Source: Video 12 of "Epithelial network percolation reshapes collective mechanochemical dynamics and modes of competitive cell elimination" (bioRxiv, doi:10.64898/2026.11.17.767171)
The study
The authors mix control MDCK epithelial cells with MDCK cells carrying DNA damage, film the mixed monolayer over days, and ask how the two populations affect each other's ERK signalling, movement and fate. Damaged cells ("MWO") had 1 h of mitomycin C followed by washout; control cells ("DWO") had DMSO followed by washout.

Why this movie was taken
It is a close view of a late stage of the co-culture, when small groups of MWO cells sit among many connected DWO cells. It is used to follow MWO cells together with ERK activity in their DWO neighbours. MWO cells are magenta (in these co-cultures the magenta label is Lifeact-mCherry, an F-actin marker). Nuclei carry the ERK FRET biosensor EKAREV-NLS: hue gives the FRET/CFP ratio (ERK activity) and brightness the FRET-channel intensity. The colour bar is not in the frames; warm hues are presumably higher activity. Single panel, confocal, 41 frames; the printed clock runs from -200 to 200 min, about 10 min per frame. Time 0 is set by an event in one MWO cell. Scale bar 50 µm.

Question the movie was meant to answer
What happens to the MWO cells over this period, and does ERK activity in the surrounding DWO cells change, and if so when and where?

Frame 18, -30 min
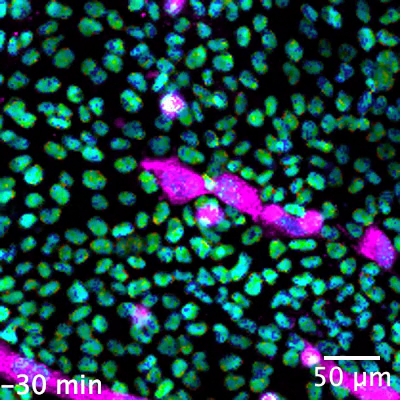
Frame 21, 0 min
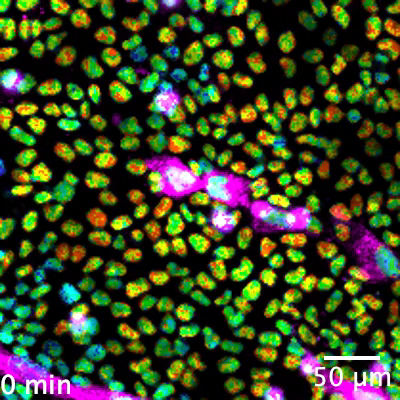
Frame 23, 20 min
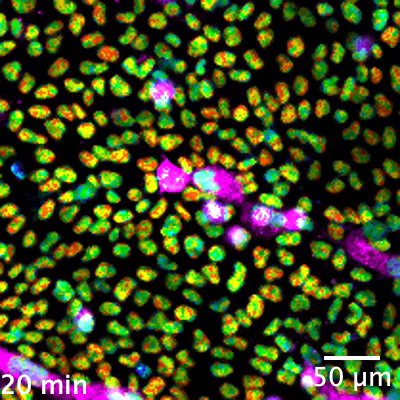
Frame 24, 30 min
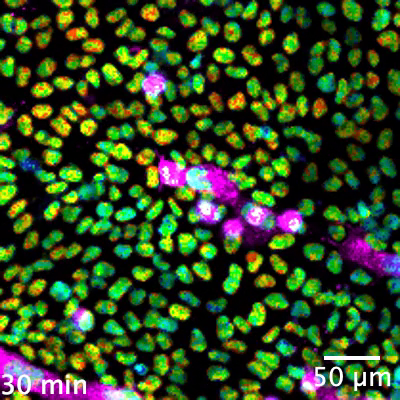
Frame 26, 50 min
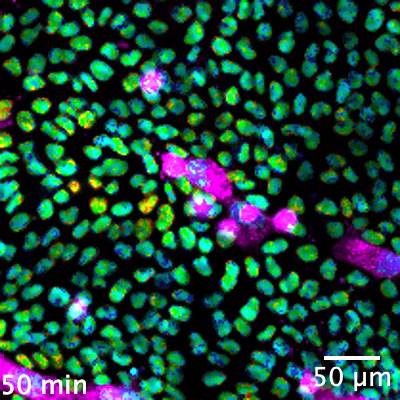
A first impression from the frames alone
The MWO cell collapses just after an ERK pulse from elsewhere reaches it. The sheet is quiet at -20 min. The pulse covers the right half at -10 min and the cell's neighbours by 0 min, and the cell's footprint then falls from about 1,210 to 670 µm² in 20 min and 450 µm² by 50 min. The order argues against the collapse having started this pulse. Inference: DWO activation could trigger or permit rounding of an already primed damaged cell, for example by neighbour contraction or by ERK input into the MWO cell. This would reverse the usual picture in which a dying cell triggers an ERK wave. The same cell survived the first pulse, and pulses occupy a large part of each cycle, so coincidence is a serious alternative.

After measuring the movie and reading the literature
Damaged cell rounds as an ERK pulse arrives
One DNA-damaged epithelial cell shrank and rounded up within about ten minutes of a travelling ERK signalling pulse reaching its healthy neighbours, a coupling that the source paper already shows in this same cell and averages over 20 cells.

The tests that would settle cause, blocking or driving pulses in the healthy cells and scoring rounding, cannot be run on these movies, and a strict 'ERK first' order did not hold for most events I could count.

In this movie one of one collapsing cell does round as an ERK pulse reaches it. The pulse covers the right side by about -15 min and the cell's surroundings by about -4 min. The footprint is 1,200 µm² at 0 min, 658 at +20 and 422 at +50, and stays small after the pulse ends. The wave came from a distance, so this cell did not start it. Two measurements blur the order: area had already fallen 24% between -40 and -10 min, and nearby nuclei were slightly more active than random ones at -20 min. The cell survived an earlier pulse, but its surroundings were then more weakly activated than most.

Video 6 tests the coincidence. After percolation, 16 of 25 detected roundings coincide with a clear local ERK rise, against 29% of ordinary live-cell frames, and the true alignment ranks first of 94 common time shifts. So timing is not random in that movie. Yet only 4 of 25 show a resolved lead; 10 share the 10-min interval of the first shrinkage, one is later and 10 have no matching arrival. Most pulses pass damaged cells without effect. A weak alignment before percolation (five events) also counts against specificity.

The reverse influence stays open. In 5 of 15 linked events neighbours lit up while the next ring was off, against 7% of arrivals at non-rounding damaged cells, and the near excess differs from random places (p = 0.034), but not from non-rounding damaged cells (p = 0.17). Here neighbours are unusually active at +20 and +30 min, during collapse. Signals in nuclei over damaged cells also follow the pulses, although sensor expression there is unclear.

The paper already has the finding. Figure 6F is this cell; Figure 6G-I averages 20; the text says activation precedes and accompanies rounding, unlike apoptosis-induced waves. I opened only Figure 6 among the figures. What remains mine is a timing null in one extra movie, a rough failure rate and a caution about order. The association is real but reported; cause and mechanism are untested here.

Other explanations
1. Coincidence: cannot be excluded for this single cell; disfavoured as the full account in Video 6 and by the paper's n = 20 average. About 0.12.
2. Rounding activates its neighbours: it did not start the main-movie wave, but local feedback is unresolved. For it: 5 of 15 rounding arrivals came while the 68-108 µm ring was still off, against 7% of 218 non-rounding arrivals; inner minus mid ring exceeds random places (p = 0.034); inner 0.204 vs 0.093 one frame after onset; halos in frames 112 and 180. Against it: inner minus mid does not differ from non-rounding MWO cells (0.072 vs 0.064, p = 0.17). About 0.35 as a contribution.
3. ERK inside the MWO cell: nuclei over MWO cells shift from blue to cyan/green with each pulse. Not excluded, but Methods make MDCK-ERK the counterpart line, so whether MWO cells carry the sensor is unclear.
4. Shared mechanics without ERK causality: untested.
5. Display artefact: rejected, as the loss is lasting and threshold-independent.

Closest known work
Nearest: the source preprint 10.64898/2026.11.17.767171 (opened): same cell, order and interpretation. Left as new: only a timing null in one movie, a rough per-pulse failure rate, and the finding that order is mostly unresolved at 10 min. PMC11308913 (opened, passages): apoptotic MCF10A cells trigger radial ERK waves; opposite order. PMC12752489 (opened, passages): Ras-driven extrusion needs ERK phosphorylation, and EGFR in the extruding cell; it discusses neighbour ERK driving extrusion in MCF10A; no travelling pulses in passages read. PMC8548211 (opened by word search for extrusion, apoptosis, contraction: no match): ERK waves in migration. Openings only: PMC7810754 (neighbour lamellipodia in apoptotic extrusion), PMC9499537 (ERK waves from apoptotic colon cells), PMC13621968 (starvation extrudes DNA-damaged cells).

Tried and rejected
The first Video 6 detector excluded high-green pixels and could shrink masks when ERK rose; replaced by masks without a green term plus a lasting-shrinkage rule. Reversible collapse in the first pulse: total area did not show it. Half-rise leads in Video 6 ranged from -71 to +24 min, too noisy to order events. That rounding starts the wave: rejected for the main movie only; left open as local feedback in Video 6. Correction: my first draft said 11 of 15 arrivals fell in the drop interval; the output shows 10, and I had given too little weight to local-first results.

